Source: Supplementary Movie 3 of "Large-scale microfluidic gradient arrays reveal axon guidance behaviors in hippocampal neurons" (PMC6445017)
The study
The authors built an array of 1024 open microfluidic chambers, each meant to hold about one dissociated hippocampal neuron from embryonic day 18 mice, and followed growth cones by time-lapse in a gradient of the diffusible guidance protein netrin-1.

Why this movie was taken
It is an example of one neuron in one chamber (about 200 by 300 µm), imaged before and during the gradient. Phase contrast, no fluorescent marker visible. Neurons grow on glass coated with poly-D-lysine and laminin; gradient experiments began about 24 h after plating. The rows of narrow channels on the left and right walls are the microjets that feed the chamber. One frame every 30 min for 12 h (printed clock 00:00 to 12:00). The netrin-1 gradient starts at 2 h; the white wedge labelled "+ Netrin-1" is thick at the high-concentration side (left). The main text gives the slope as 1 ng/mL per µm. Scale bar 50 µm.

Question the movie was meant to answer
What do the neuron's processes do before and after the netrin-1 gradient is applied, and is there any relation to the gradient's direction?

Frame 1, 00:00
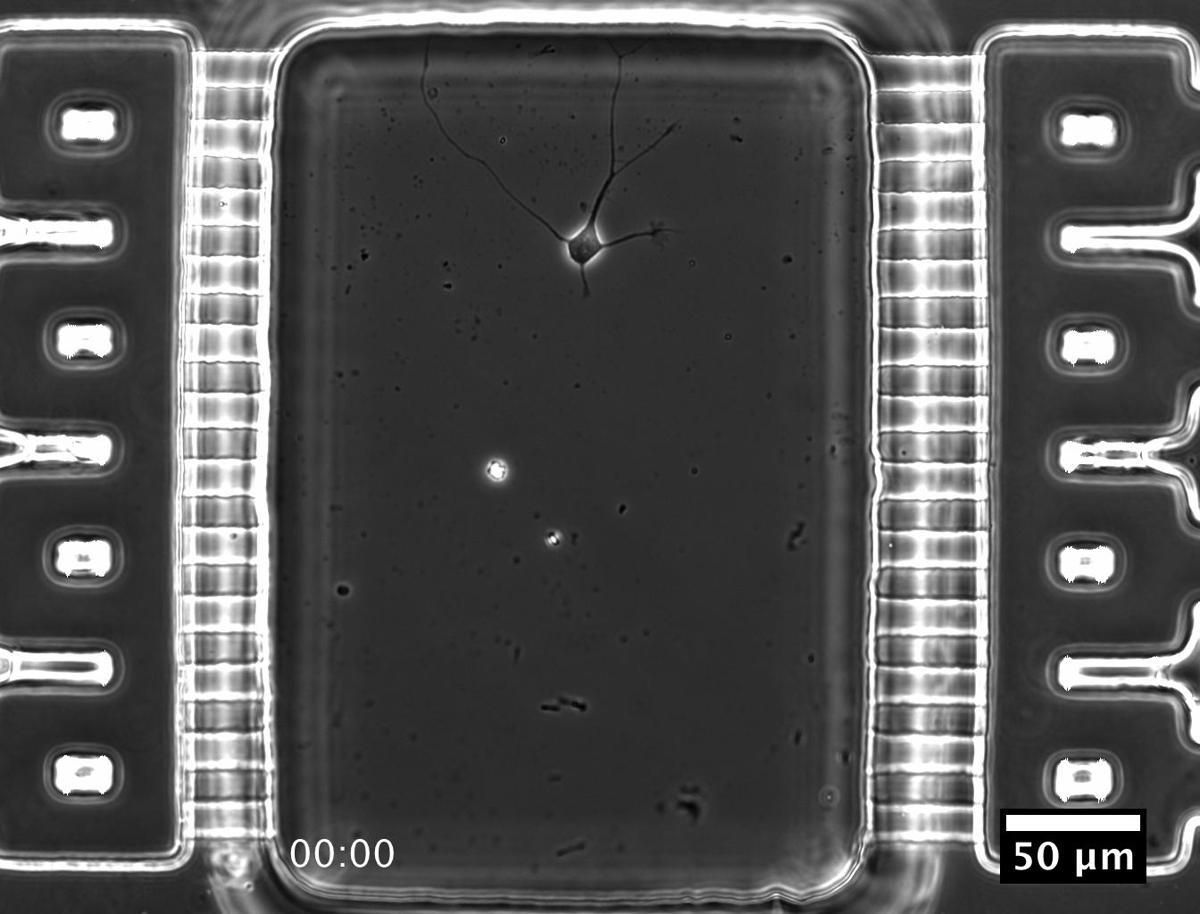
A single hippocampal neuron, about a day after plating, is building its first processes before any netrin-1 gradient is present. Each process lengthens by microtubule assembly and membrane addition behind a growth cone, whose actin-rich filopodia and lamellipodia grip the laminin and poly-D-lysine coating and sample the surroundings. In other neurons, netrin-1 binding to DCC biases actin assembly and adhesion toward one side of the growth cone and so steers it; UNC5 receptors can turn this attraction into repulsion. Other hippocampal neurons on laminin turned in response to netrin-1 gradients (PMC6080949), but postnatal rat hippocampal growth cones were both attracted and repelled (PMC3765352), so either direction is possible here. From 2 h, the microjets will supply netrin-1, highest on the left, so turning or selective growth along the left-right axis would be the sign of guidance.

The neuron's outgrowth is already uneven. Its flattened, attached soma sends one thin process roughly 100 µm up and left to the chamber's end wall, and a second that forks, with one branch reaching the same wall and the other ending free. A shorter process toward the right ends in a splayed growth cone, and a stub points down. The longest is probably the future axon, though no marker confirms this. This layout arose without the gradient, so it is the baseline. The small bright round bodies below are probably dead cells or debris.

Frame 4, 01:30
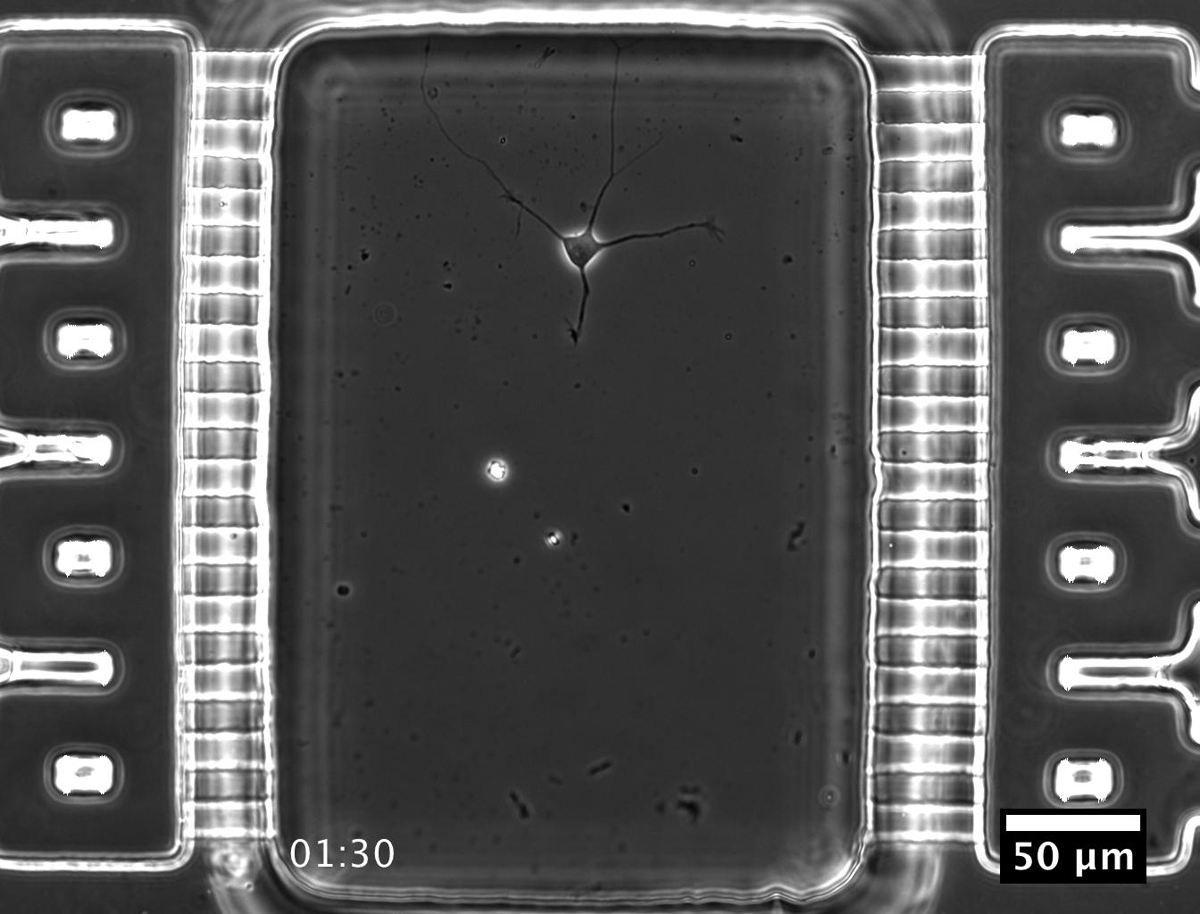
Before any netrin-1 arrives, the neuron shifts growth into its short processes. Measured from the soma edge, the rightward one lengthens from roughly 22 to 43 µm, and the downward stub more than doubles, from about 11 to 28 µm. Both advance most between 00:30 and 01:00 and slow by 01:30. Their growth cones change between spread and compact shapes, as expected when actin-driven protrusion alternates with consolidation of the shaft. The downward tip already heads about 27° toward the future netrin-1 side during its last half hour.

The long upper-left process gains a splayed, filopodia-bearing swelling about 23 µm from the soma edge by 01:30. The shaft behind it is thicker, while the thin distal part persists. This is probably a growth-cone-like actin wave. In other hippocampal neurons on their first day in culture, such waves leave the soma once or twice an hour at 2–3 µm/min and widen the shaft in and behind them, letting in more growing microtubules (PMC4805541); whether they speed net growth is disputed (PMC5741660). A new side branch is the alternative; rapid outward movement would favour a wave. Meanwhile the free branch of the forked process thins.

This uneven, shifting growth is intrinsic: rightward extension now cannot count as repulsion from netrin-1.

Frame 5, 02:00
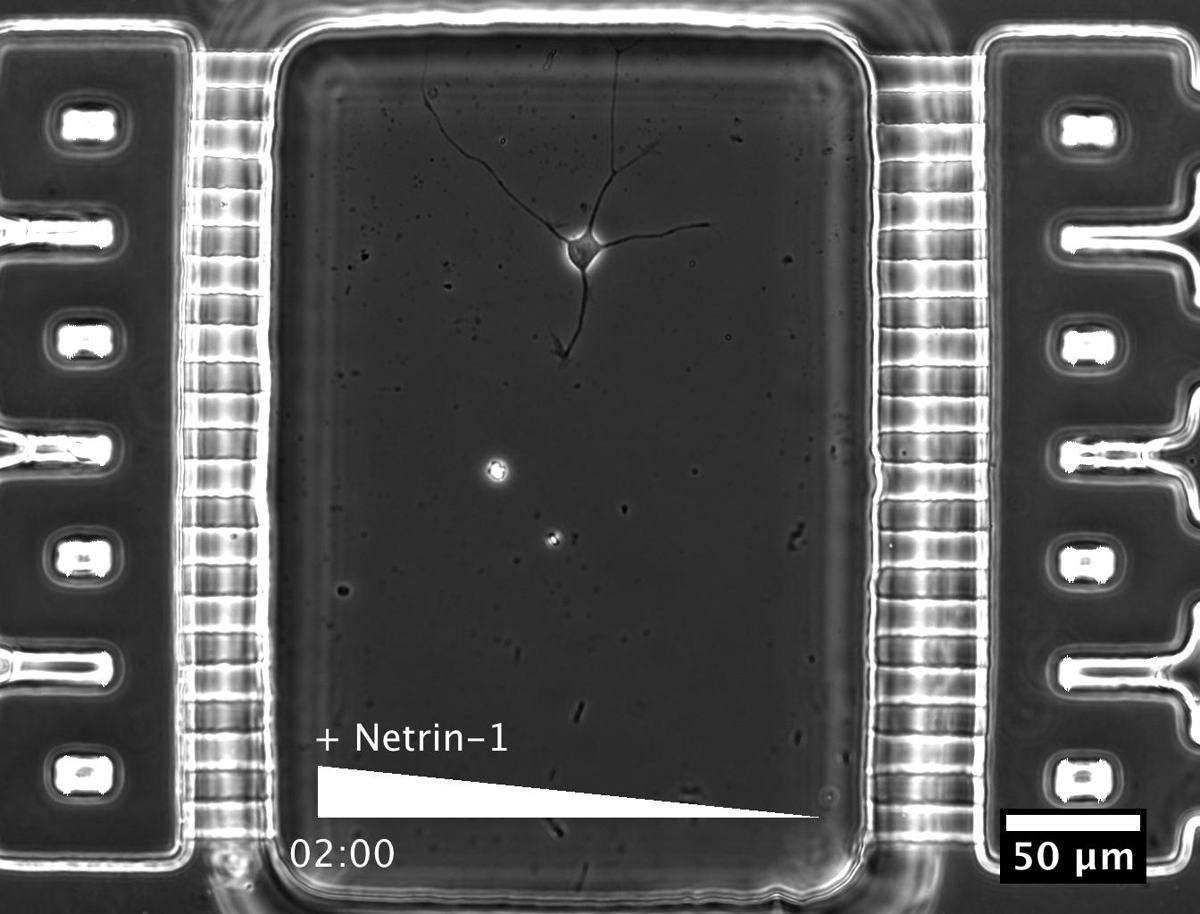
The neuron redistributes its growth just as netrin-1 is switched on, so this interval is still essentially baseline. The splayed swelling on the long upper-left process has gone from its place near the soma; the shaft is now thick for about 70 µm and ends in a dark bulb close to the end wall. If the bulb is the same structure, it moved about 48 µm in half an hour, roughly 1.6 µm/min, close to the speed of actin waves in other hippocampal neurons. This favours a wave that temporarily widened the shaft over a side branch, although the half-hour sampling cannot follow it directly. A small new filopodial fringe sits at the base of the same process, possibly the next wave starting.

The free branch of the forked process, thinning earlier, is thicker again and carries a small splayed region, probably renewed actin protrusion. The rightward process loses its spread growth cone and ends in a thin tip, hardly shortened: a pause or partial collapse. The downward process advances about 7 µm and its tip bends left, about 36° toward the source side. That bend points up the gradient, but it developed before netrin-1 could plausibly have acted, so it is not evidence of attraction.

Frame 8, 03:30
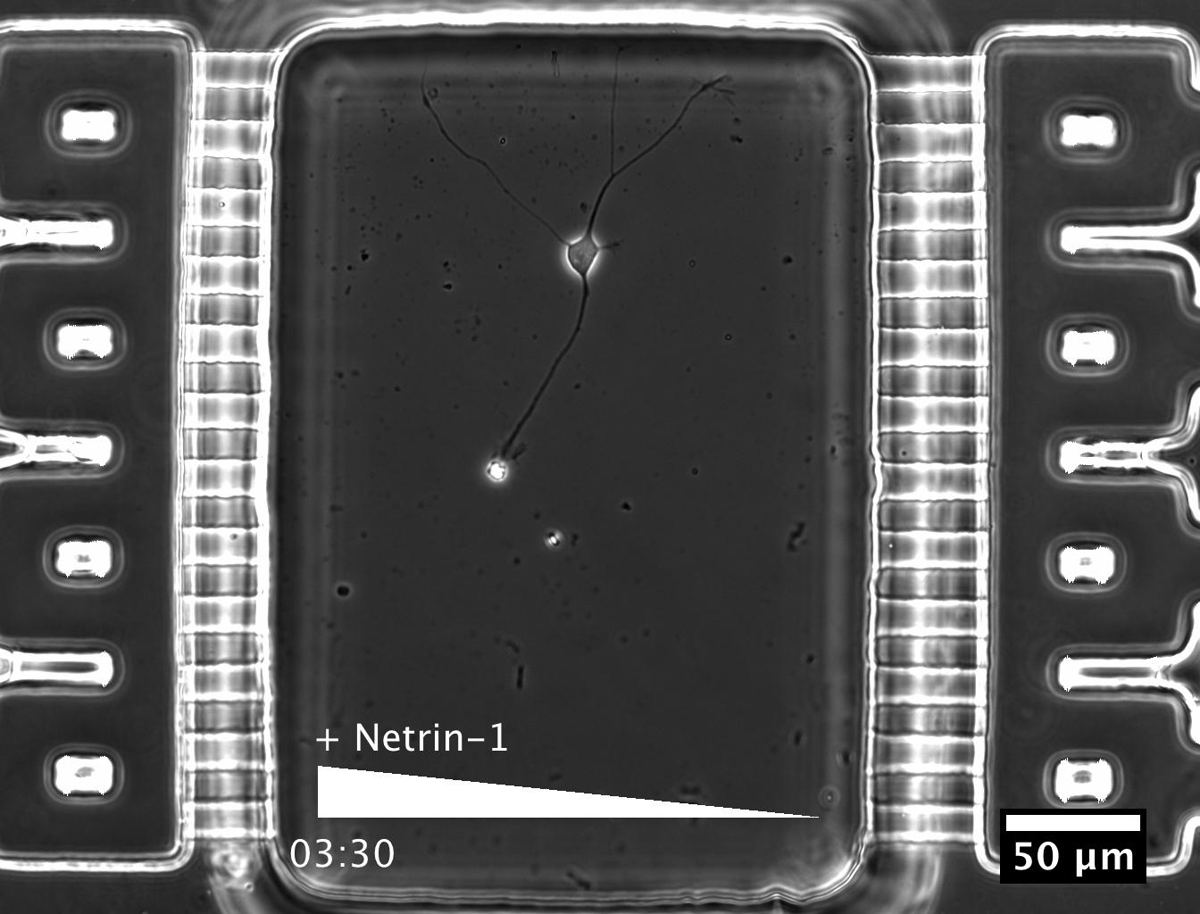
Within 90 minutes of netrin-1 starting, the neuron withdraws one process and extends two others, so its response to the gradient is mixed. The rightward process retracts from about 42 µm to a stub, mostly in the first half hour. Its growth cone had already collapsed at 02:00, so netrin-1 repulsion isn't needed to explain it.

The downward process advances about 40 µm, accelerating after 02:30 to roughly 36 µm/h, until its splayed growth cone meets the bright round body. It heads toward the netrin-1 source, but at 28–36° from straight down, no steeper than the 36° it held before netrin-1. It therefore grows faster without turning further: compatible with attraction or promoted outgrowth, but also with simple persistence. Its shaft thickens and straightens, probably as microtubules fill it and the growth cone pulls it taut. Meanwhile, the free forked branch grows roughly 25 µm up and right, down the gradient, with a fanned tip beyond, and its stem thickens.

The upper-left process shows a splayed swelling about 46 µm out at 02:30 and a fan at the end wall by 03:00, after which its proximal shaft thins again. Following the fringe at its base at 02:00, this is probably a second actin wave running to the tip, with the shaft narrowing once it has passed. Competition for limited cytoskeletal and membrane supplies could link these gains and losses.

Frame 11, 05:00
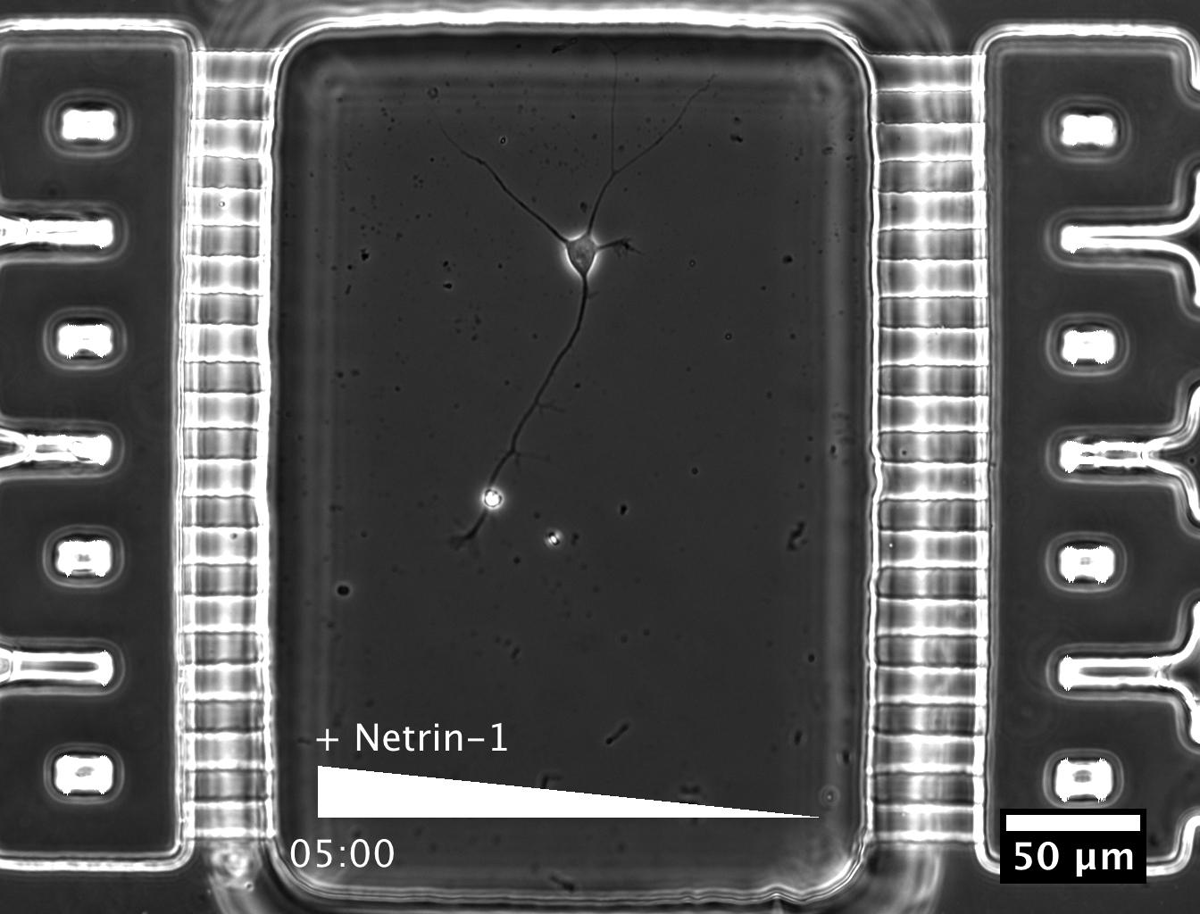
The downward process becomes the neuron's dominant, steadily growing process, probably the axon candidate rather than the longest upper process I favoured at first. Its growth cone passes the bright body and advances about 35 µm, at roughly 23 µm/h, much like hippocampal axons in another netrin-1 gradient device, which averaged 24 µm/h (PMC6080949). The path runs mainly downward until 04:30, then angles more clearly toward the netrin-1 source by 05:00. DCC-mediated attraction could do this, but one short turn, back to about the heading it held before netrin-1, is weak evidence.

The bright body shifts back toward the soma, then forward along the process, so it is probably stuck to the membrane and pulled by cytoskeletal flow and shaft movement. By 05:00, fine protrusions emerge behind it on the down-gradient side, likely filopodia or early branches.

The forked process's free branch thins and loses its splayed tip. On the upper-left process, a fringe at the base at 04:00 is followed by a splayed swelling about 24 µm out at 04:30 and a thickened shaft to about 43 µm at 05:00, probably another actin wave; even so, its distal end withdraws, so a wave here does not secure net growth. The rightward stub extends, shortens and re-extends with a small splayed growth cone, arguing against sustained repulsion.

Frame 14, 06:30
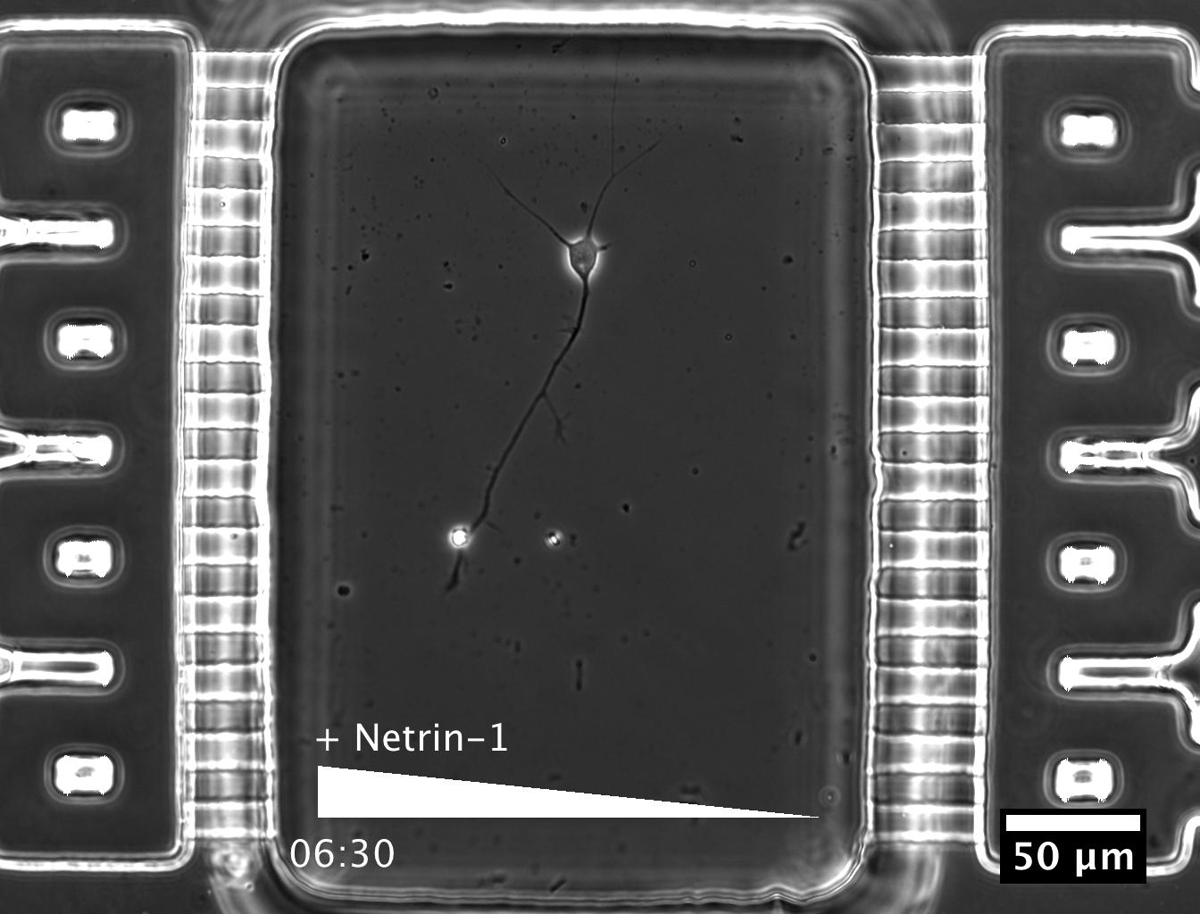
The neuron commits further to its downward process and pulls the others in, strengthening the case that this is the axon. The free forked branch loses about 30 µm, and the upper-left process's thick shaft shortens by about 17 µm, from 45 to 28 µm, leaving a thin thread ahead. The rightward process splays at 05:30, then shrinks to a stub. Because processes on both the up- and down-gradient sides retract, competition for growth resources or inhibition from the dominant process fits better than netrin-1 guidance.

The downward process gains only about 20 µm, roughly half its earlier rate. Its growth cone fans out at 05:30, probes with filopodia and narrows by 06:30, heading mainly downward across the gradient. The turn toward the source was therefore not sustained, weakening the case for attraction. The bright body keeps pace about 20 µm behind the tip, so it is probably being towed.

The side protrusions at 05:00 were transient. By 06:30 a branch of nearly 20 µm with a splayed tip leaves mid-shaft, slightly down-gradient; filopodia nearer the soma may mark another actin wave.

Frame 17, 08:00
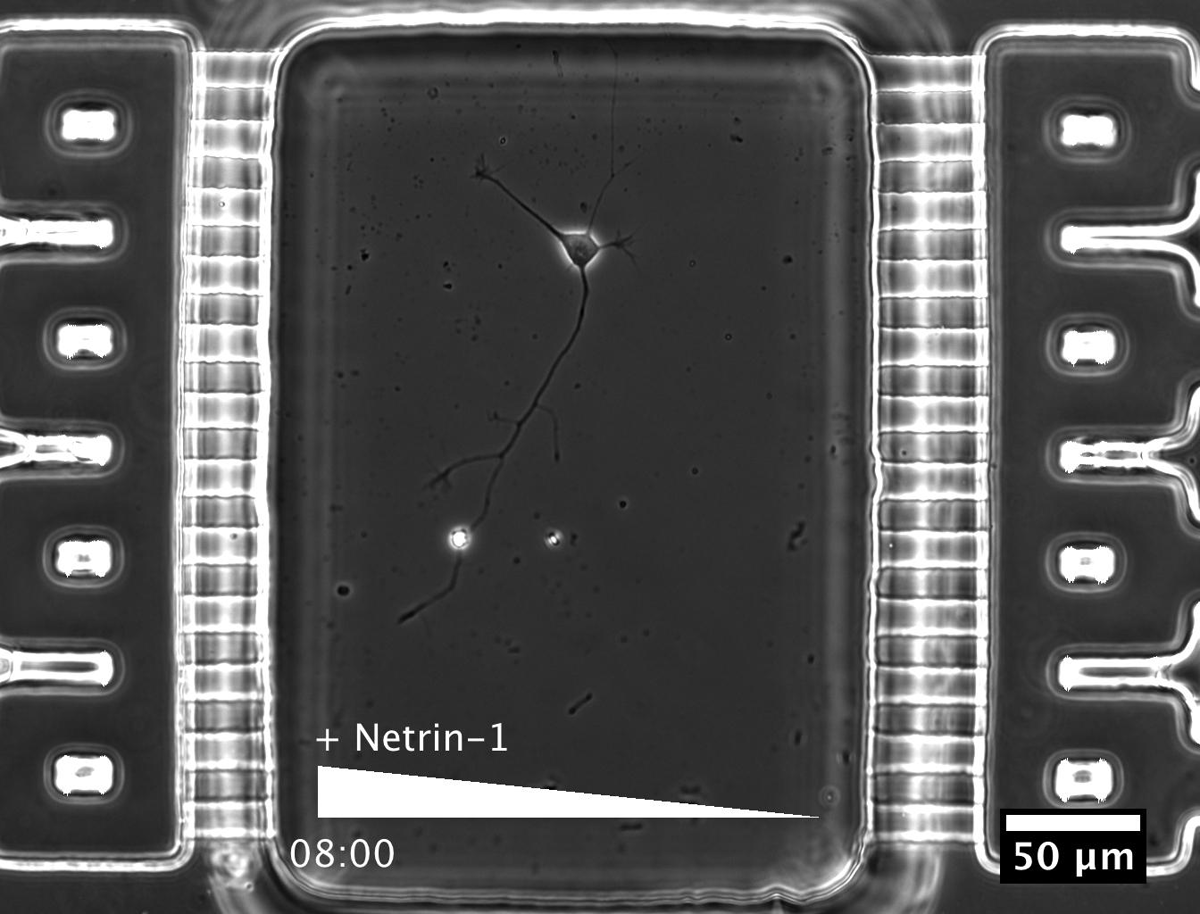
The neuron's downward process now turns and branches toward the netrin-1 source, the clearest gradient-aligned growth so far. Its growth cone stalls until 07:00, bends by 07:30, then advances about 16 µm by 08:00, at roughly 60° from straight down toward the source, steeper than any earlier heading. A filopodia-bearing swelling on the mid-shaft at 07:30 becomes a branch of about 30 µm with a splayed growth cone by 08:00. The older down-gradient branch stops lengthening after 07:00, then thins and loses its splayed tip.

DCC-dependent actin assembly could drive this bias, and netrin-1 induces shaft filopodia and then branches on embryonic day 16 mouse cortical axons (PMC5645936). An actin wave is an alternative trigger for the branch, though it would not by itself explain the direction; the filopodial tuft near the soma stayed within a few micrometres from 06:30 to 07:00, so it is unlikely to be that travelling wave.

The upper-left process rebuilds too, its thick shaft growing from about 19 to 39 µm behind a splayed end. The forked process behaves differently: its fork swells and splays briefly at 07:30, but by 08:00 the stem is thin again and little of its free branch remains. The rightward stub also fans out, with a shaft of about 12 µm, so the cell is not responding uniformly. The bright body stays put while the tip moves on, so my towing interpretation no longer fits this stage.

